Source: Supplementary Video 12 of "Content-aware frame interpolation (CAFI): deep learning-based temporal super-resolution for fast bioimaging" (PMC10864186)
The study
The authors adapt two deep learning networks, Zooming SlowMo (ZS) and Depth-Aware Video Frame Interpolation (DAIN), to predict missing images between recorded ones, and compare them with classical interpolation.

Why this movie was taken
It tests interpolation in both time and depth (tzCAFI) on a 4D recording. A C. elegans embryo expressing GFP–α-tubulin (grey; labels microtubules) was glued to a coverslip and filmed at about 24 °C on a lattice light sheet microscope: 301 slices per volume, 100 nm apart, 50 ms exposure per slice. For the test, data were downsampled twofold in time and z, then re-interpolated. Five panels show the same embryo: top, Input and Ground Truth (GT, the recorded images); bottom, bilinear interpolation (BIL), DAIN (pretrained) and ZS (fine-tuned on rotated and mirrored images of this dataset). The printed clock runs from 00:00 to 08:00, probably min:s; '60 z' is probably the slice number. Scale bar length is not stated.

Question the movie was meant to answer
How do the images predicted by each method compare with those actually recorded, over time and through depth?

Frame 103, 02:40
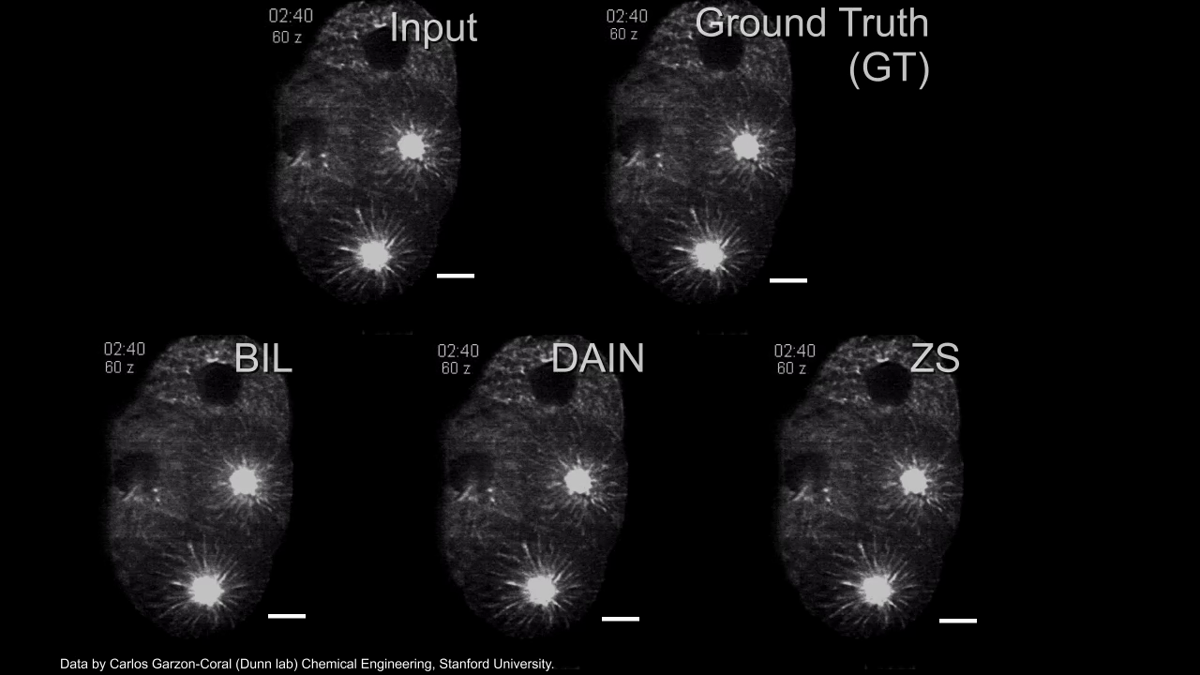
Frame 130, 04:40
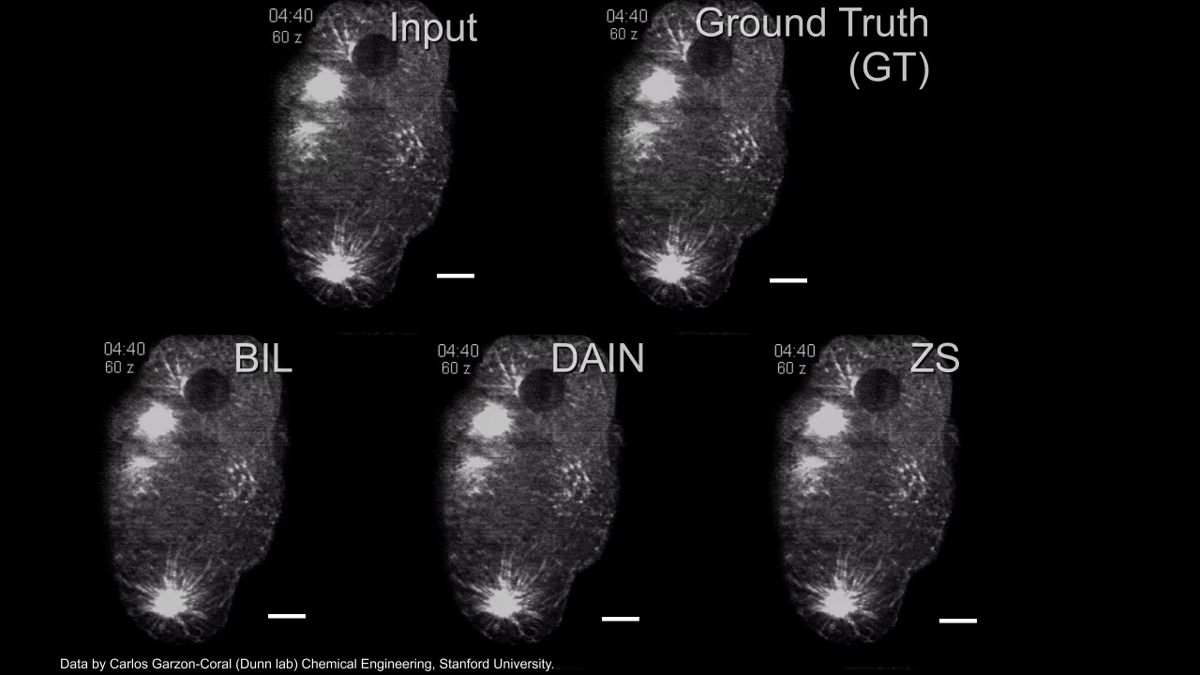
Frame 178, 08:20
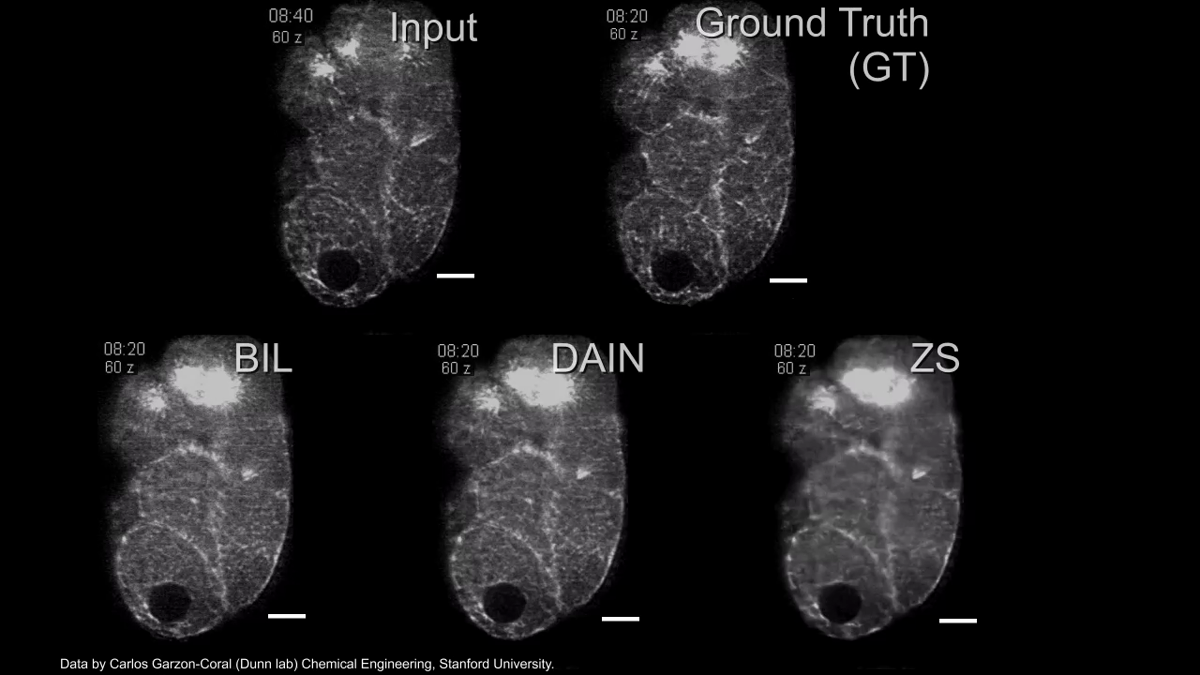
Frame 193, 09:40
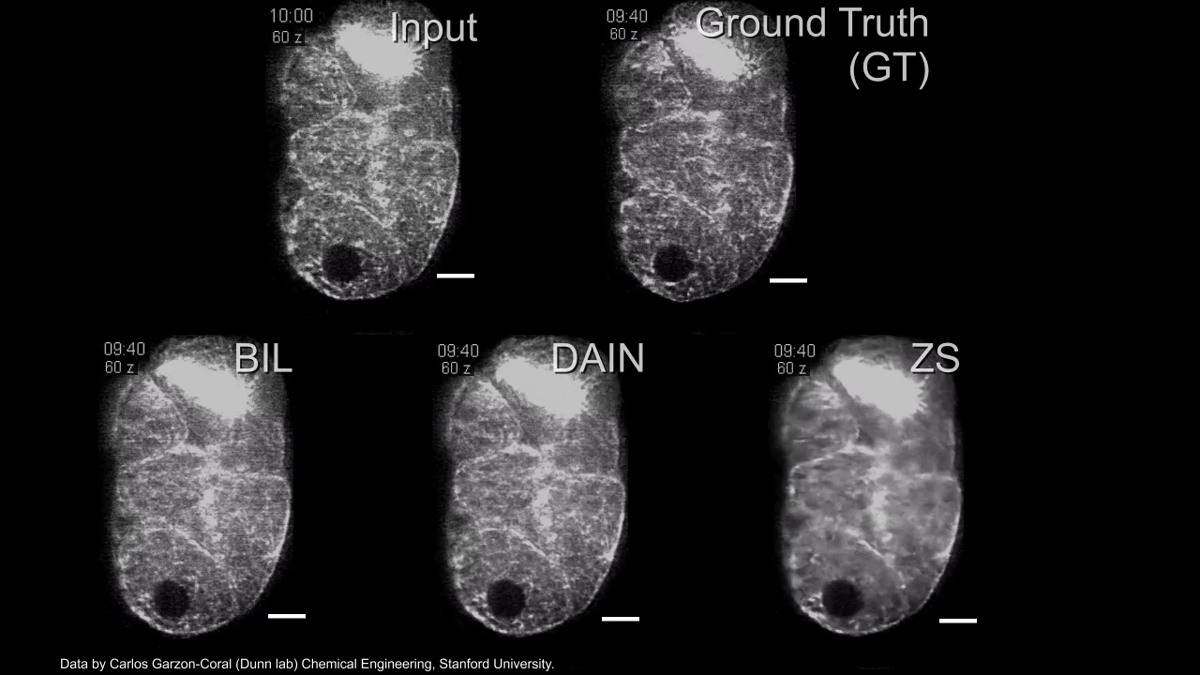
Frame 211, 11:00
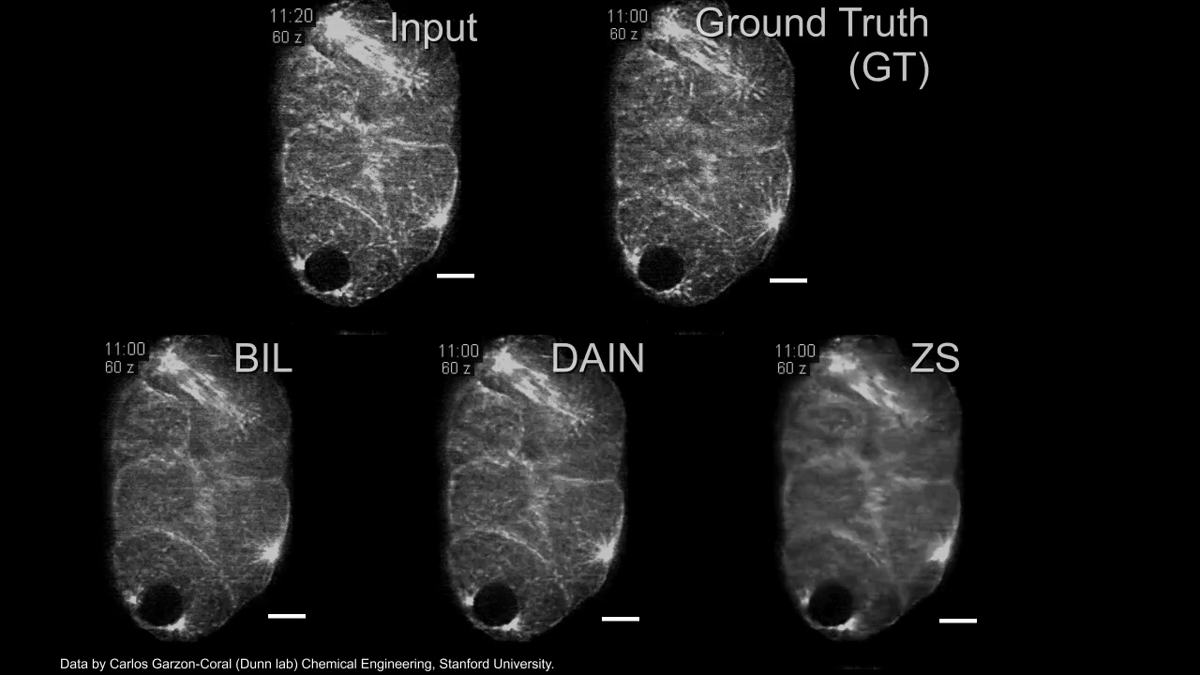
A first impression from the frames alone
The midzone changes from an end-on ring to an in-plane needle, possibly a read-out of spindle skew during AB cytokinesis. Seen: the scattered dots become a ring about 05:40-06:20, a compact spot at 06:40, a wedge at 07:20-07:40 and a thin oblique needle at 08:00, before fading. A bundle seen end-on gives a ring or spot, whereas one lying in the slice gives a needle, so the midbody has probably tilted into the plane. Established: AB daughters skew left-right during cytokinesis, and chiral cortical flows contribute. Inference: the tilt could record that skew from one slice and date it to roughly 06:40-08:00. A furrow moving in from one side could also drag or bend the midbody.

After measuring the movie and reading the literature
A shrinking spindle remnant, briefly cut as a needle
In the one dividing worm-embryo cell that could be followed, the microtubule bundle between the daughters goes from ring to spot to a needle lasting two time points in one optical slice; a deeper slice from the same paper suggests the bundle still ran mainly along depth shortly before, so the needle does not show that it tipped over.

What cannot be tested comes first. The bundle's 3D axis at 08:00-08:20, the comparison with the other AB cell, and embryos with altered flow are all out of reach here. Everything below is one cell in one embryo.

The embryo has four cells; order of division identifies the flank cell as ABp (inference). In it, microtubule dots gather into a crescent, then a hollow ring about 4 µm across at 06:00, then a spot of about 3 µm at 06:40. The spot becomes a wedge at 07:20 and a needle, about 2.6 by 1.3 µm, at 08:00. That image was recorded and is the same in every panel. The shorter 08:20 needle is in Ground Truth only; the interpolated panels show it rounder. At 08:40 the object is compact (ratio 1.4), although a faint 09:00 image again reads 2.3. The observation stands, with the needle limited to two time points.

Does the needle mean the midbody has tipped into the slice? At 00:00 the ABp poles are about 10 µm apart in depth and 1.9 µm apart in the plane, about 10° from depth. The movie slice lies about 5 µm from the mid-plane. Supplementary Fig. S11 shows a bright ABp midbody in a slice about 4.8 µm deeper. Fitted on three landmarks, it lies 0.5-1.0 µm from the movie object at 07:00-07:40, or 6-12° from depth. A rod of this width needs 37-54° to give a ratio of 2. This speaks against tipping, but weakly. Fits on two landmarks reach 34°, the S11 midbody is itself elongated, and its time could be anywhere from 07:00 to 08:00, so a late tilt is possible. Pixel size is also uncertain: a table in the paper appears to give a value about 23% smaller.

My best account is that the slice cuts the off-centre, frayed end of a bundle narrowed by cytokinesis. The main rival is a brief bend at that end; the object drifts about 2.3 µm sideways and then back. Neither cause is tested.

Skew of ABa and ABp by about 20° with chiral flow is already measured from nuclei in 3D (PMC4269833) and followed across divisions (PMC7394549). Midzone displacement by an asymmetric furrow is described for AB (PMC6983721). What is left as new is the appearance of one midzone in one slice. It cannot date or measure skew. The source paper shows this midbody in Figs S11-S13 without comment. Low interest.

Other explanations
1. The whole midbody tips into the plane with AB skew (first reader): about 0.18. For: elongation and 2.3 µm drift over 06:40-08:00; elongated S11 midbody; the worst two-landmark fit allows 34°. Against: three-landmark fits give 6-12° at 07:00-07:40, whereas a rod 1.0-1.3 µm wide needs 37-54° for a ratio of 2, depending on slice thickness; published skew is about 20-24°; the shape is compact again by 08:40, though 09:00 again reads 2.3 at low contrast.
2. One end of the midbody is bent or dragged by the furrow or neighbours: about 0.25. For: asymmetric furrowing pushes the midzone in the AB cell; the drift here. Against: the drift is first towards the free surface, and no membrane is labelled.
3. A cell border or separate structure: about 0.06. Against: frame-by-frame continuity with the ring. For: images are 20 s apart, so continuity is not proof.
4. Display or interpolation artefact: about 0.01. Against: present in recorded images.

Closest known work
Nearest: PMC4269833 (opened at passages). ABa and ABp skew clockwise by about 20° during cytokinesis with chiral flow; ABa 23.6° in controls, from nuclei at the start and end of telophase, with a 3D angle too. Same cells and stage. Left as new: only the look of one ABp midzone in one slice.
PMC7394549 (opened at passages): chiral flows and spindle skew over the first nine divisions, with tubulin-marked poles; not midzone shape.
PMC6983721 (opened at passages): in the AB cell an asymmetric furrow pushes the midzone against EMS. Closest for midzone displacement, one division earlier.
PMC5087666 (opened at passages): release and uptake of the first midbodies; not ABp orientation.
PMC10709429 (abstract opening only): asymmetric ring closure in C. elegans embryos.
PMC6803361 (abstract opening only): rotational flow in compressed embryos.

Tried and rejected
Skew from the depth sweep: first time point only. Reverse pass as a repeat: same images. ABa as a second case: midzone not in the slice. GFP-PH embryo: no microtubules. My first report gave one by-eye offset (0.5 µm, 6°, at most 17°) and said a ratio of 2 needs about 60°; a check replaces these with a spread of fits and 37-54°. It also said every interpolated panel shows the same needle; that holds at 08:00 only. A wrong first crop (first picture) was discarded, and the overlaid scale bar picked up in a check was ignored.

